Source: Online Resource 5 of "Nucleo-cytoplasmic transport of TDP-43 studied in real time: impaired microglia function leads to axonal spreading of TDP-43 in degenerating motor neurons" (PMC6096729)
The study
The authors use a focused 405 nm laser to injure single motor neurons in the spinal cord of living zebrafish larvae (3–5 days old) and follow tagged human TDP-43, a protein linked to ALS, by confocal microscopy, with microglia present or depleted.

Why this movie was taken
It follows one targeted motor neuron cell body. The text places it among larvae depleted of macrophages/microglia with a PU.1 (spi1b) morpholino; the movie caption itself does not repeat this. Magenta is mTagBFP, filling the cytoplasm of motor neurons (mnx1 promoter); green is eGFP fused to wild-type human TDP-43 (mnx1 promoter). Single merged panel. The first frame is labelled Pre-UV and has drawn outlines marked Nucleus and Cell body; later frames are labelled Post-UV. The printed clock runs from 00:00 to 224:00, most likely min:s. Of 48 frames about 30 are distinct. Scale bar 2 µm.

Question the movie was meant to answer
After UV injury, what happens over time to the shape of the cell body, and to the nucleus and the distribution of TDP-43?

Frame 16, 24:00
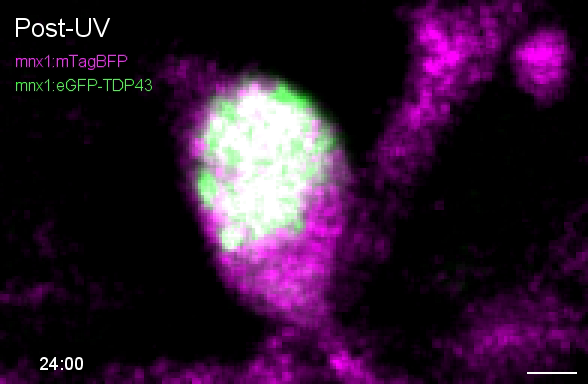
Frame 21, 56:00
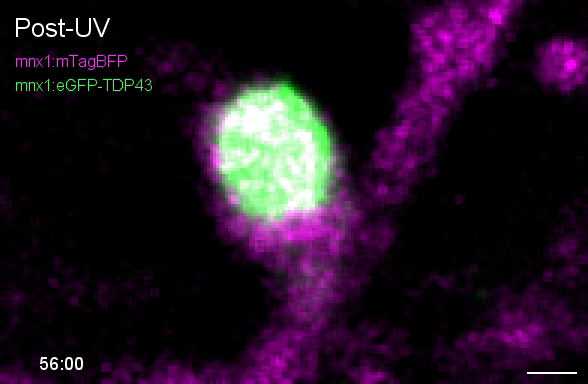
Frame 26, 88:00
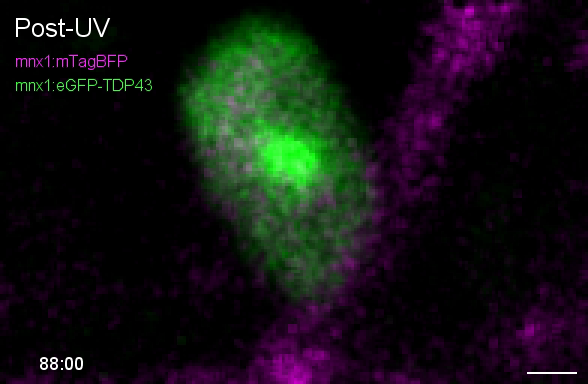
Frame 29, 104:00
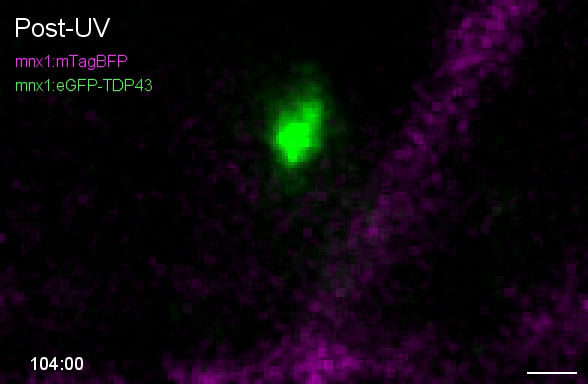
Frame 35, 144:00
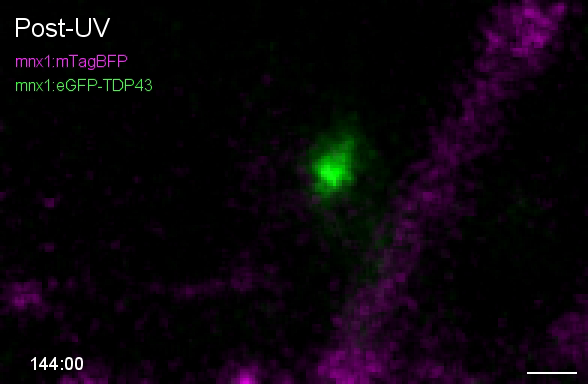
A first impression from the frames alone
The nucleus compacts first, then the soma swells and empties: a pyknosis-like phase followed by an oncosis-like phase in one cell. Seen: after roughly an hour with little TDP-43 leaving the nucleus, the soma narrows and the nucleus becomes smaller and smooth by 56 min. From 64 to 88 min TDP-43 fills the cytoplasm while the soma grows beyond its starting section. By 104 min the soma is gone. Known: shrinkage with nuclear condensation is typical of apoptosis, and swelling with loss of contents is typical of oncosis or lytic death. Inference: the cell may start a programmed or energy-limited shrinkage and then switch to lysis when ion control or ATP fails, or as secondary necrosis because no phagocyte removes it. The turn from shrinking to swelling falls in the same 8 min step as the first clear TDP-43 release, so the two may share one permeability event.

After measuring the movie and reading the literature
Injured neuron shrinks first, then swells and bursts
After laser injury, one fish motor neuron and its nucleus slowly shrank for nearly an hour, then within about half an hour the cell body swelled, filled with the nuclear protein TDP-43 and emptied; this order was clear in only one filmed cell.

The sequence is real in this cell, but the order is clear in only 1 of 3 cells filmed from before TDP-43 release, and no marker of death pathway was imaged.

Between 8 and 56 min the TDP-43-filled nucleus fell from 27.7 to 19.8 µm² while becoming smoother and brighter. Its edge also sharpened (0.73 to 0.52 µm), so neither bleaching nor simple defocus explains it. The soma narrowed in green (48.4 to 36.4 µm²) and, in most directions, in mTagBFP. Cytoplasmic eGFP stayed flat to 56 min, then nearly doubled by 80 min as the outline grew to 56.3 µm² at 88 min. The cell was round at 96 min and gone at 104, leaving a bright nuclear remnant.

Two corrections: compaction began by 16 min, and swelling is strong only against the 56 min waist. Growth beyond the starting size is uneven, and the hand-drawn pre-UV outline is larger than any later one. A tilt or section change remains possible.

Other movies mostly speak against a general rule. MOESM7 swells first; MOESM6, starting late, shows no prior shrinkage. MOESM4 looked like a repeat, but its nuclear edge softened and an uninjured neighbour dimmed and blurred in the same frames, so it is ambiguous.

The best reading, at about 45%, is apoptosis-like shrinkage ending in secondary necrosis. Cultured apoptotic neurons shrink the nucleus without prior swelling, whereas necrotic-like ones swell it first; this lab's UV injury gives soma shrinkage and Annexin V label; unscavenged apoptotic cells balloon and lyse. All of this is inference. A single pyknotic necrosis fits nearly as well. Missing phagocytes are not shown: about a third of morphant larvae kept labelled cells at 3 dpf, and numbers recovered by 5 dpf. Swelling and release begin in the same 8 min step, which cannot prove one shared permeability event.

The paper reports swelling in 10 of 14 cells, release during expansion, pyknosis and dissolution, with shrinkage only afterwards. Fig. 4, apparently this cell, jumps from pre-UV to 1h12m and skips the narrowing; the Fig. 8 model starts with swelling. What is new is therefore an unreported early shrink phase in one published cell, during which TDP-43 stayed nuclear. Z-stacks with membrane, caspase and propidium iodide markers, with and without microglia, would decide the cause.

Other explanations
1. One regulated or photo-oxidative necrosis with pyknosis from the start, with no switch (about 32%). FOR: 405 nm injury is photo-oxidative (established knowledge); pyknotic, Annexin-negative necrosis follows photodynamic injury (PMC4284736, abstract only); the order varies between cells here. AGAINST: Annexin V and soma shrinkage earlier in this UV model; about 50 min of falling size.
2. Tilt or section change makes the 56 min cell look small (about 18%). FOR: the cell drifts about 30 px, neighbouring mTagBFP brightness varies 62-95, only one merged view exists, left side does not narrow after 32 min. AGAINST: gradual over six distinct frames, both channels, nuclear edge sharpens. The neighbouring process as control is too noisy to settle it.
3. Bleaching or thresholding (about 3%). AGAINST: nucleus brightens while shrinking; same fall at several thresholds.
4. Swelling is only TDP-43 lighting up an unchanged soma (about 2% for the whole effect; a partial contribution is likely). AGAINST: mTagBFP outline also widens from 56 to 88 min, and Fig. 4biii overshoots the pre-UV outline.

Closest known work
Nearest: PMC6096729 (source, opened): same cell; swelling, release, pyknosis, dissolution; the early shrink phase is what is left as new. PMC4553390 (opened): same lab and UV method; soma shrinkage with intact membrane and Annexin V; passages read describe no later ballooning and no nuclear tracking. PMC5216131 (opened): unscavenged apoptotic cells bleb, balloon and lyse through DFNA5/gasdermin E; cultured cells, not neurons in vivo. PMC9359995 (opened): cultured neurons; apoptotic nuclei shrink, necrotic-like nuclei swell first; no shrink-then-balloon soma in the passages read. PMC5501159 (opened): light-induced single-neuron apoptosis in vivo with pyknosis and soma shrinkage; no ballooning in the passages read. Abstract only: PMC7835517 (apoptotic volume decrease, necrotic volume increase), PMC4284736 (pyknosis in photodynamic necrosis).

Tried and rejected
Bleaching as cause of nuclear shrinkage: rejected, clipped fraction rises. Simple defocus: rejected for the nucleus, edge sharpens. MOESM4 as a repeat: downgraded to ambiguous after its edge was found to soften and an uninjured neighbour to dim and blur. MOESM4 size comparison across frame 28: rejected, abrupt gain or display jump. MOESM7 as support: rejected, it swells first. MOESM2/3 as clean controls: rejected, soma not resolved. Row-by-row soma widths: too noisy where the soma meets axon and neighbouring process, replaced by sector radii. Neighbouring process as focus control: lower rows too noisy.

